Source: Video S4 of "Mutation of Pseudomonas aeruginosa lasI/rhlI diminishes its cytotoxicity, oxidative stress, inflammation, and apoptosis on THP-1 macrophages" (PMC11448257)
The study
The authors delete the signal-synthase genes lasI, or lasI and rhlI, in P. aeruginosa PAO1, put the genes back on a plasmid, and compare the strains' gene expression, biofilm, motility, virulence factors and effects on THP-1 macrophages.

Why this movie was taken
It is one of five matching movies, one per strain, of bacteria in LB liquid medium. This one is ΔlasI-Comp., the lasI deletion mutant carrying lasI on plasmid pRK415. Single panel, inverted microscope, 60x phase contrast; no fluorescent label is described, so the green is probably only a display colour. Imaris tracked the bacteria automatically in 2D. Coloured lines are tracks, coloured by time (bar at lower right, blue early to red late); lines of all colours are already drawn in the first frame. Magenta circles probably mark the detected bacteria at each moment. 51 frames, about 0.15 s apart; the printed clock runs from 0 to 7.874 s. Scale bar 15 µm.

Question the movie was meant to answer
How do bacteria of this strain move in liquid: how fast, how far and along what kind of path?

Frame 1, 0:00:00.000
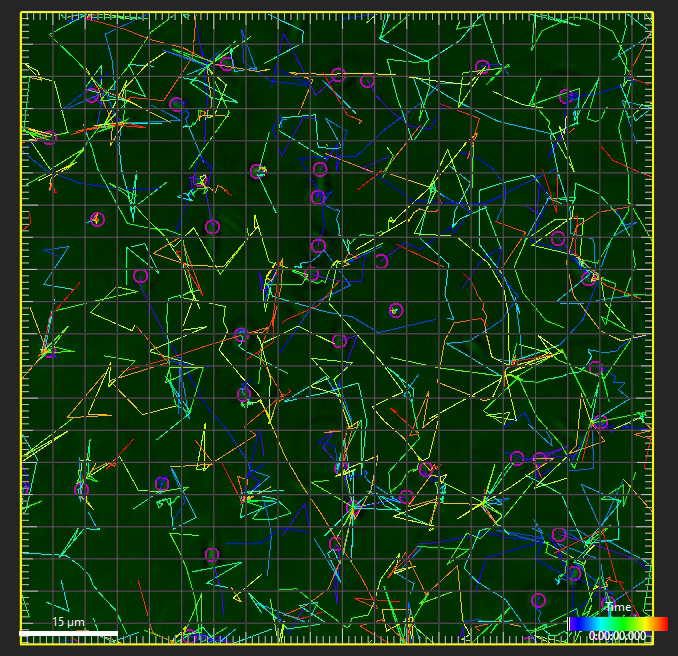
Each cell here is a Pseudomonas aeruginosa rod, a species that normally swims with a single polar flagellum driven by a rotary motor powered by ion flow across the inner membrane. In other work, these cells run at tens of µm per second and reverse when the motor switches direction, so paths bend sharply between fairly straight runs. LasI makes the signal 3-oxo-C12-HSL, which activates LasR and helps switch on the rhl system and many virulence genes. This mutant carries lasI on a plasmid, so the movie probes how cells swim with the synthase restored; judging rescue requires the matching strains.

The population already looks mixed. Roughly 40 objects are detected across a field nearly 100 µm wide, and the tracks, drawn in advance for the whole recording, show what they will do. Some cells stay within a few µm, such as the bright, haloed one above and left of centre; they are probably attached, or non-swimming and jostled by Brownian motion. Not every tight knot is a cell, though: the isolated one near the centre and another toward the left edge show no clear body and sit at the same places in the recordings of all four other strains, so they are probably fixed blemishes in the imaging. Other cells follow straight or gently curving paths of 20 µm or more, consistent with flagellar runs. Many paths zigzag sharply, which could be reversals, but at 0.15 s sampling the tracker may also join different fast cells.

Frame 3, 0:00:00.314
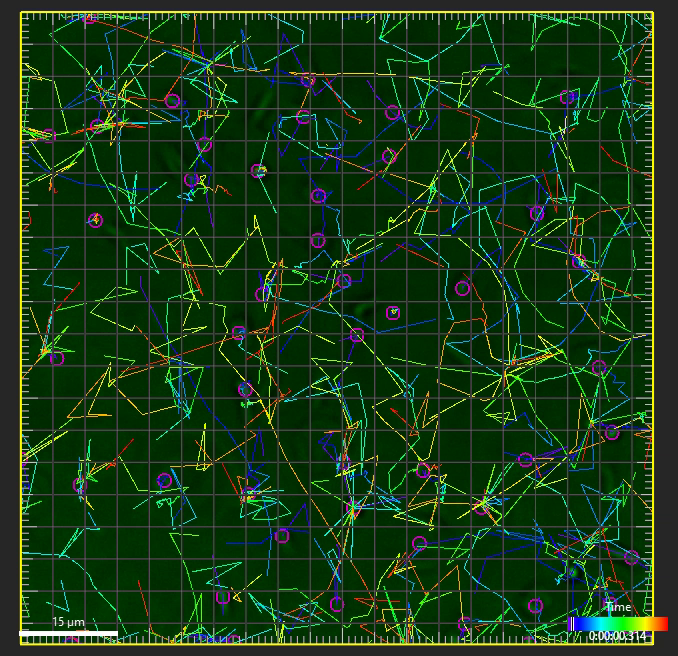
The swimmers and the near-stationary cells now separate clearly. One rod in the lower field covers about 7 µm in 0.31 s in two nearly equal, aligned steps, or roughly 20 µm/s. Another near the top keeps a similar pace and heading. This fits a polar flagellum turning steadily in one direction, so the motor supports normal-looking runs in at least some lasI-complemented cells. A third detection advances about 12 µm, which implies roughly 40 µm/s; it could be a faster cell or a mistaken link.

Over the same time, several knot-forming cells shift by no more than about 1 µm. That is compatible with attachment or with Brownian jostling of non-swimming cells, and the interval is too short to tell these apart.

Faint, blurred rods pass without being marked, and some detections vanish mid-field. Cells are probably swimming through the focal plane, so 2D tracking clips their runs and misses the depth component of their speed.

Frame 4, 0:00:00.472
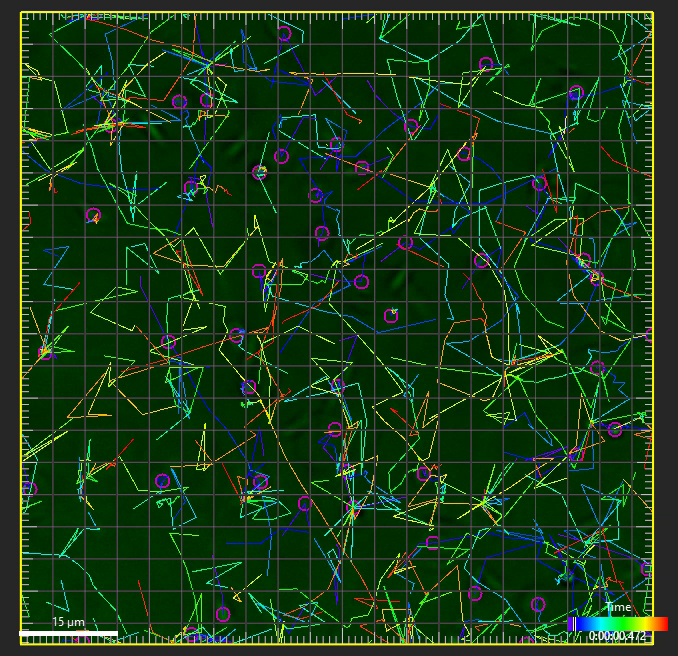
Flagellar swimming carries several cells about 4-7 µm in this single 0.16 s interval, roughly 25-45 µm/s. Right of centre, one cell advances about 5 µm, and its drawn track continues much the same way, as expected if the motor held one rotation direction. The fastest apparent step, about 7 µm in the upper centre, is less certain because neighbouring swimmers could be swapped.

By contrast, the confined cells again shift only about 0.2-0.8 µm. Brownian motion of a micrometre-sized rod would give about this much in 0.16 s, so no active flagellar thrust is needed. The marker on the fixed blemish near the centre also jumps about 0.6 µm here, however, so these shifts lie within the position error and fit a cell held still at the surface equally well.

Near the centre, an unmarked rod comes into view as an elongated body, its long axis pointing away from where a blurred, unmarked cell lay before. If they are the same cell, it swam nearly 8 µm lengthwise while changing focus; two different cells are equally possible. Missing such cells may bias the measured speeds low.

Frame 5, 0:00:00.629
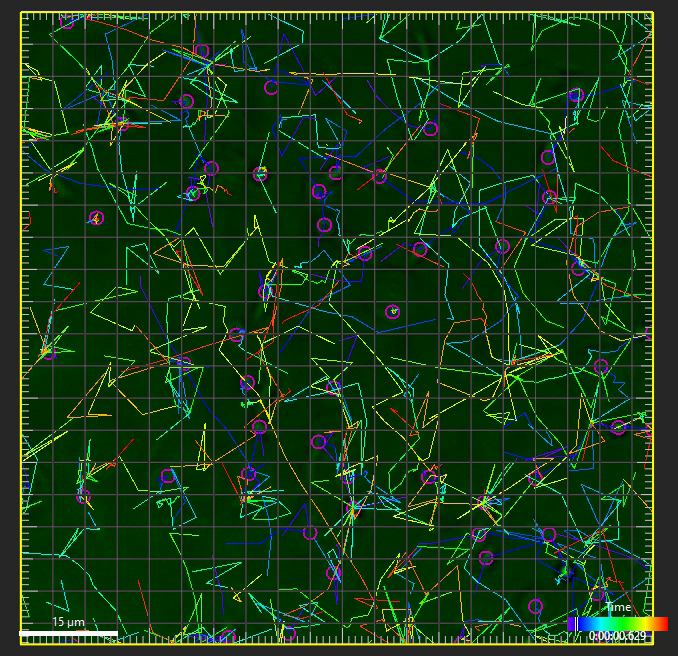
Flagellar swimming goes on, and one cell just right of centre appears to change heading. Its track arrives crosswise, then turns nearly a right angle and covers about 4 µm in 0.16 s (27 µm/s). A true reversal would send it back along its path, so this looks more like a reorienting turn. A motor pause has been proposed for such turns in P. aeruginosa, but newer work disputes it and describes a slowed state in which the flagellum wraps around the body and turns the cell [PMC13584743]; the tracker may also have joined two cells. Other swimmers gain about 2.5-5.5 µm, roughly 15-35 µm/s, so speeds differ widely even within this complemented strain; steps tilted in depth would also look shorter.

The slow cells shift by up to about 1 µm in various directions, with no net displacement across the group, so no shared fluid drift is evident. Markers on the fixed blemishes jump by 0.5-0.8 µm as well, so this interval cannot tell free, non-swimming cells from attached ones.

The unmarked central rod is no longer evident, consistent with it swimming out of focus.

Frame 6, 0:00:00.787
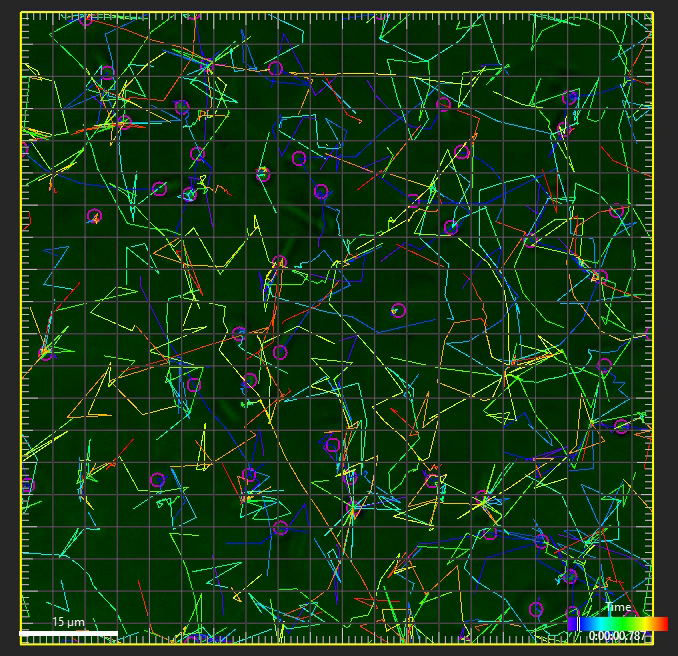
Flagellar propulsion continues, and one cell in the upper part of the field, right of centre, tightens a curve that it has followed since the recording began. It turns to the same side at every step, gently at first and now by roughly 70°, yet keeps about 18-23 µm/s before the bend and reaches about 27 µm/s after it. A cell that turns steadily one way without a clear stop suggests circling near the glass, where drag on the counter-rotating body and flagellum bends a run, more than a motor pause; a wrong link at the sharp bend remains possible. The turning cell from the last note loses its track here, so its turn remains unconfirmed.

Slow cells shift in mixed directions by about 1 µm or less. Markers on the fixed blemishes also jump by up to 0.9 µm, so Brownian jostling and wobbling on an attachment cannot be separated from position error.

Several unmarked swimmers appear near the centre as faint streaks up to about 7 µm, longer than a typical rod; motion during the exposure or defocus probably stretches them. Nearby, tracks show one cell replacing another at almost the same spot, so cell identities remain uncertain.

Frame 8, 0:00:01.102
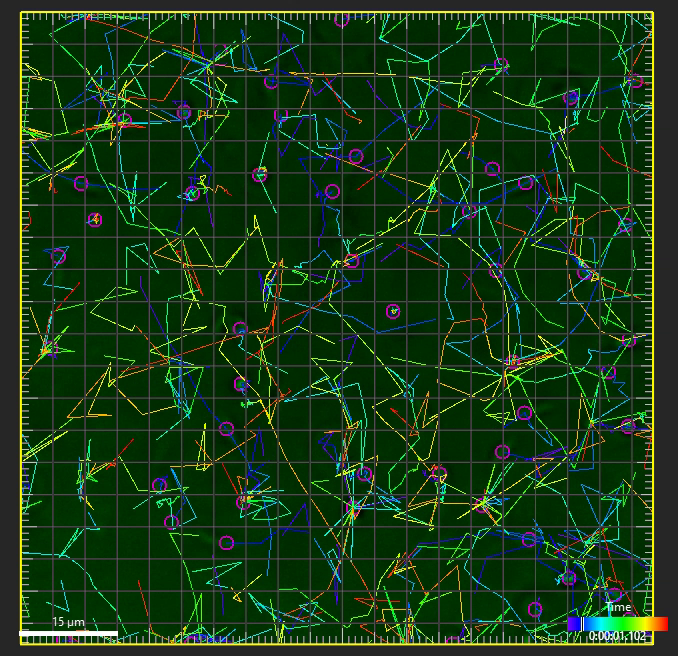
Sustained flagellar thrust carries two cells through nearly straight runs over both sampling steps, as expected if each motor held one rotation direction for at least 0.3 s. In the upper left, one cell covers about 12 µm (38 µm/s). Left of centre, another covers about 8 µm (26 µm/s); it has held nearly this pace and heading since 0.472 s, for some 16 µm. The first lengthens its step from about 5 to 7 µm, which could mean acceleration or a run tilting back into the imaging plane.

A lower swimmer keeps its pace (about 4, then 5 µm) while veering roughly 40°. Because it barely slows, a gradual curve or wobble of the cell body fits better than a long motor pause.

The isolated marker near the centre jumps about 1.3 µm and then partly back, but it lies on the fixed blemish, so this measures position error rather than a tethered cell. A genuine confined cell, the haloed one above and left of centre, moves less than 1 µm per step.

One fast track implies about 70 µm/s for one step, then 45. The first is probably a mistaken link, so peak speeds need caution.

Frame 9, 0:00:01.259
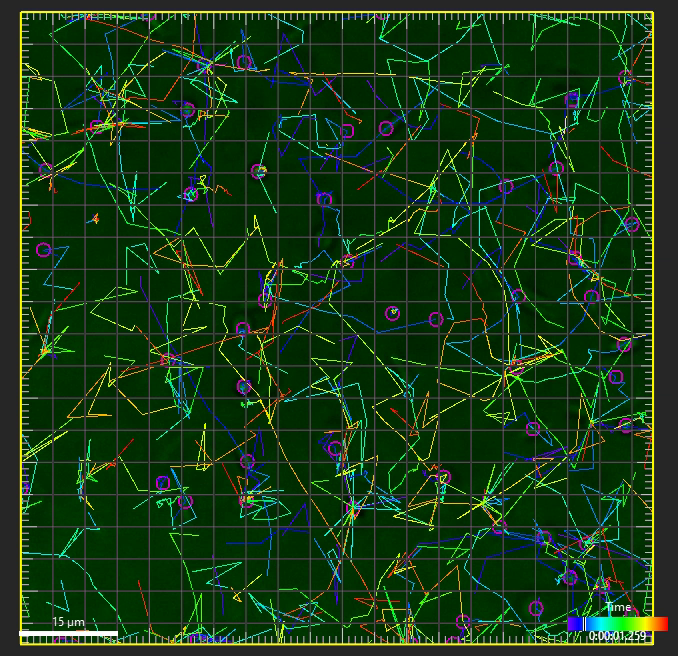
Steady flagellar thrust extends the upper-left run into a third step: the cell adds nearly 6 µm (about 36 µm/s) while veering only slightly, making roughly 18 µm in 0.47 s. Its motor probably kept one rotation direction throughout. Because this step is a little shorter than the last, the earlier lengthening more likely reflects varying tilt or position error than acceleration. Left of centre, the other long runner adds about 6 µm on nearly the same heading, reaching some 22 µm in 0.79 s.

Right of centre, two neighbouring swimmers each cover about 5 µm (32-33 µm/s) on different headings, so bulk flow cannot account for their motion. Between them, a slower cell advances about 3.5 µm (22 µm/s) along a gently bending path whose drawn continuation curves back. This could be circling near the glass, where drag on the counter-rotating body and flagellum bends a run.

The fixed blemish toward the left edge loses its marker here, so detections come and go even where nothing moves.

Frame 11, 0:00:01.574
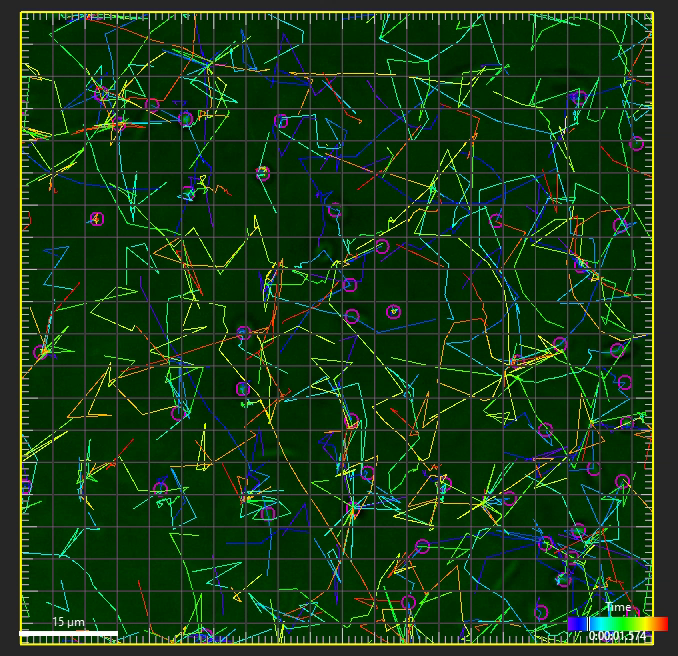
Flagellar swimming continues, and one cell on the right side now gives a clearer curved run. It covers about 4 and then 5 µm (24, then 33 µm/s) while veering roughly 20°, and its drawn path bends on the same way. Keeping its speed through the bend argues against a long motor pause. Drag near the glass could curve the path, but two steps cannot establish circling. The long runner, now in the lower field left of centre, adds about 5 and 4 µm while bending gently, some 31 µm in 1.1 s, so its motor probably still holds one direction.

A slow cell just above centre shifts about 1 µm, then nearly 2 µm in the next step. It may be starting to swim, breaking free or tilting, as its drawn track leads away from this spot.

Two slow cells left of centre move only about 0.3 µm per step, compatible with attachment and within the position error. The fixed blemish toward the left edge regains its marker, so its brief loss was a detection gap.

Near the centre, one track implies 57 then 30 µm/s; the first step may be a wrong link.

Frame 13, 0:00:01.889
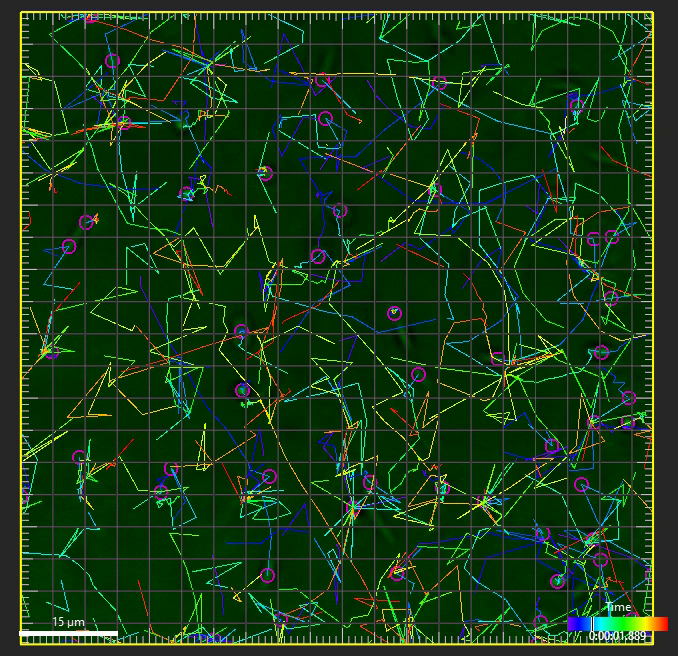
Flagellar thrust carries one cell, left of centre in the lower field, through two more steps of about 3.5 and 6 µm (roughly 21, then 38 µm/s). This is the same runner that has been followed since 0.472 s: it has now covered about 40 µm in 1.4 s, averaging 28 µm/s and bending gradually by some 40°. Ten markers in a row along one smooth path make chance linking unlikely, so its motor probably kept one rotation direction throughout; two markers on the same drawn path at the start would extend the run to nearly 50 µm. Real acceleration or a run levelling into the focal plane could each explain the longer last step.

A slower group is also directional. Near the right edge, an in-focus rod advances along its long axis by just under 1 µm, then about 1.5 µm, while a cell below it moves 2.6 µm over both steps. Brownian jostling becomes less likely when steps share a direction, so these may be weak, starting or surface-hindered swimmers.

The isolated central marker shifts nearly 1 µm and returns as a blurred swimmer appears beside it; since it lies on the fixed blemish, the swimmer's phase halo probably displaced the detection. The slow cell just above centre adds under 1 µm, so it has not clearly begun a run.

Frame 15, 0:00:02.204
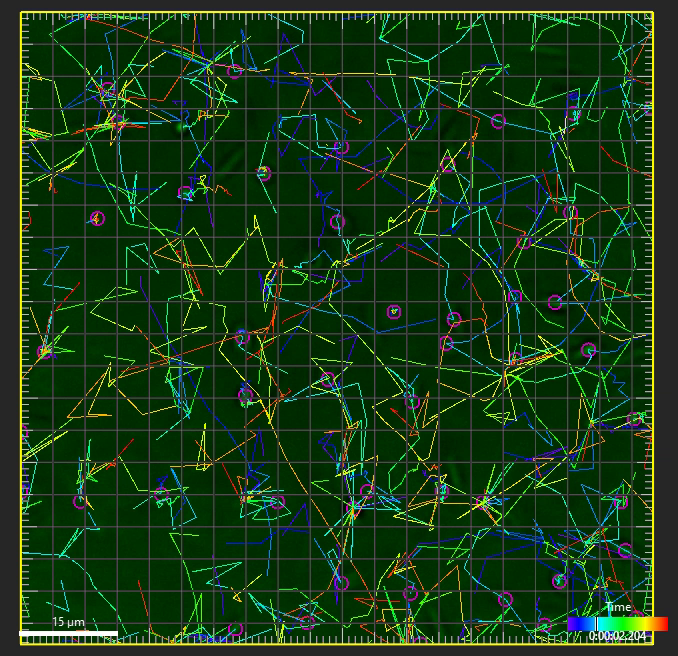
Weak or hindered propulsion now looks more likely for the slow, in-focus rod near the right edge. It advances about 1 µm in each step on the same heading, keeping about 6-7 µm/s over roughly 0.6 s. Brownian jostling should not sustain one direction that long, so it is probably swimming slowly, perhaps dragging along the glass, although local flow could contribute. The slow cell just above centre shifts along a different heading, so any such flow is not shared across the field.

Just below and right of centre, another cell appears to slow: about 4 µm (24 µm/s), then 1.6 µm (10 µm/s) on a heading turned nearly 90°. A motor pause with reorientation fits, as does contact with the surface or a tilt out of the plane.

Fast flagellar swimming persists on the right side, where one cell covers about 6 µm (39 µm/s). A step in the upper right implies over 50 µm/s, but two earlier detections could precede it, so that speed is unreliable.

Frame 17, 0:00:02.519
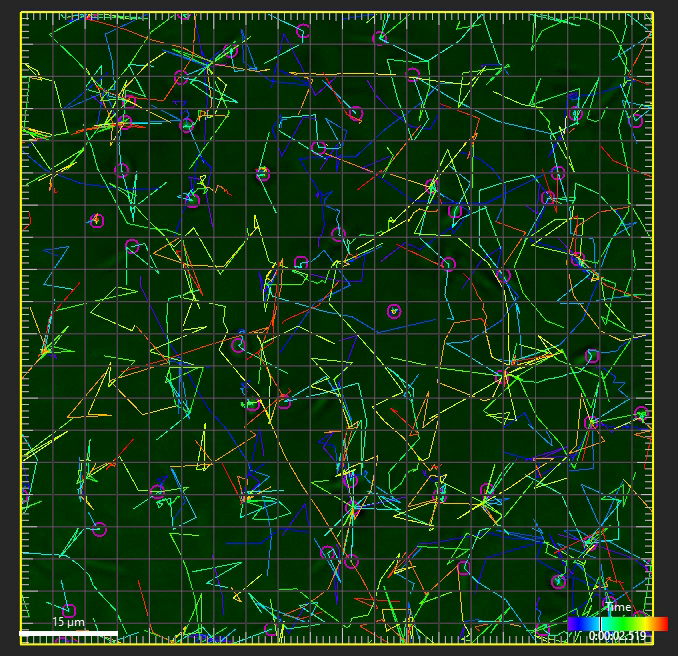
Flagellar thrust continues in two cells right of centre. One covers about 4 µm, then 6 µm (roughly 25, then 37 µm/s) with almost no change of heading, consistent with a motor holding one rotation direction. The other covers about 4, then 4.5 µm while veering some 25° without slowing, so a gradual curve fits better than a motor pause. The fast upper-right track from the last note gains two more steps of 7-8 µm on nearly the same heading, making about 23 µm in 0.47 s. Three near-equal, aligned steps make a real run near 50 µm/s plausible; runs of 55-59 µm/s have been measured in this species [PMC6759568].

The slow cells near the right edge no longer look steadily propelled. One shifts about 0.3, then 0.8 µm; another moves about 1 µm per step but turns sharply. This weakens my case for sustained slow swimming and makes surface-hindered or Brownian motion more plausible.

A marked swimmer right of centre loses its detection as a blurred, unmarked streak appears nearby, probably the same cell leaving focus, though a different swimmer is possible.

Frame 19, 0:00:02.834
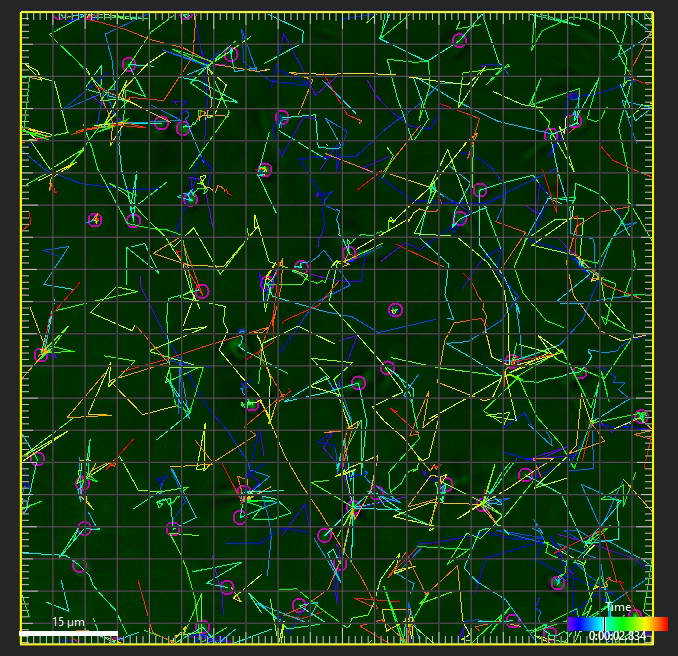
Flagellar thrust drives sustained runs in several cells. One just below centre makes two aligned steps of about 6 µm each, covering nearly 12 µm (36-38 µm/s), while an upper-left swimmer holds about 25 µm/s on a straight heading. Both probably kept one motor direction. Right of centre, another cell covers about 6, then 7-8 µm while veering some 40°; its first heading follows the blurred body's long axis, which supports that link.

A slower neighbour gives a better reversal candidate: it moves about 2.3 µm, then 1.8 µm nearly back along its path. A switch within a sampling step would shorten the net displacement, although wobbling or a mistaken link could look similar. In the upper right, a track advances nearly 6 µm, then only 0.3 µm, consistent with a motor pause, surface capture or a swapped identity.

The slow rod near the right edge moves again, by about 1.2 and then 1.8 µm on one heading, which revives the case for slow propulsion. Left of centre, a nearly stationary cell stays visible after losing its marker, so the tracking misses slow cells too.

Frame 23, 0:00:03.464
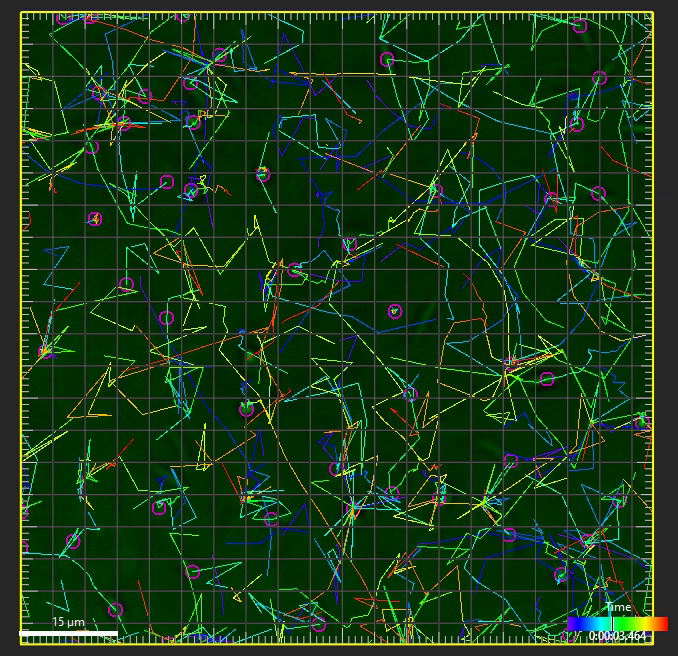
Flagellar thrust carries one lower-left cell through a persistent, gently bending run. It keeps a similar heading over four steps and covers about 9 µm in 0.63 s, slowly at first (roughly 10-15 µm/s) and then near 24 µm/s. Brownian motion could not sustain this, so slow swimmers do exist here; the final gain could be real acceleration, release from surface drag or a run levelling into focus. The slow rod from the right edge supports this: it adds about 5 µm in four steps on nearly one heading, and has now moved some 13 µm in 2.2 s (about 6 µm/s).

In the upper left, one track runs nearly 8 µm, then about 6 µm almost straight back. The geometry suits a motor reversal, but the marker then lapses, so two cells may have been joined. A neighbouring knot shows how this can happen: an object there stays put with its own marker while detections appear on either side, and the drawn path links them through it. This weakens earlier reversal candidates, especially spokes radiating from knots.

Left of centre, another swimmer covers 5 µm, then 3 µm after turning about 75°, consistent with a reorienting turn.

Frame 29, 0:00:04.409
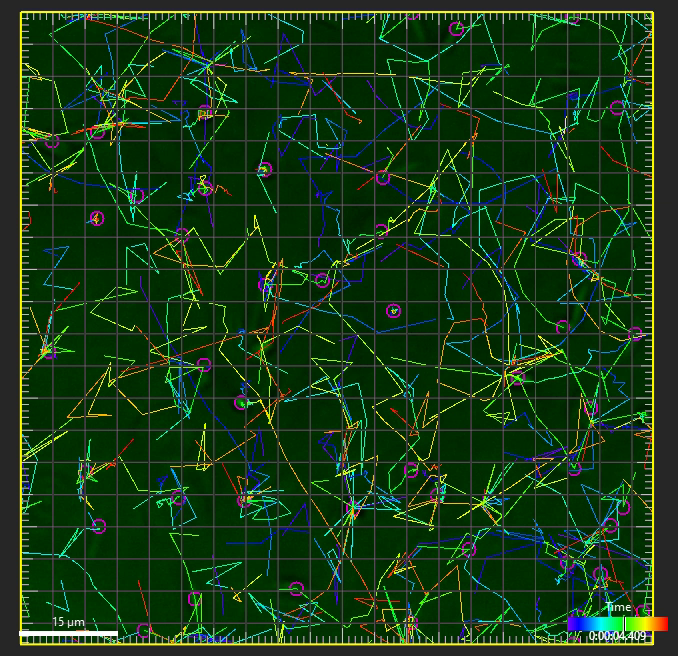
Flagellar runs now end in two kinds of turn. In the upper left, one cell runs about 13 µm at roughly 20-30 µm/s, veers about 50°, then continues at nearer 15-20 µm/s. A brief motor pause could reorient it, while surface drag or tilt could explain the slower run. Left of centre, another cell swims about 14 µm in a fairly steady direction, slows, then heads almost back for some 7 µm. This is a stronger reversal candidate because its marker persists throughout, although the last step implies nearly 50 µm/s and may be a wrong link.

Near the right edge, a third cell curves without stopping: it covers about 18 µm in 0.63 s at 26-32 µm/s while turning some 60° to one side, as a cell circling near the glass would.

Just above centre, one slow cell barely moves for 0.3 s, then advances 4-5 µm; its neighbour travels about 5 µm overall. Two upper-left knot-forming cells also shift about 2 µm the same general way. Weak swimming or local drift could explain this.

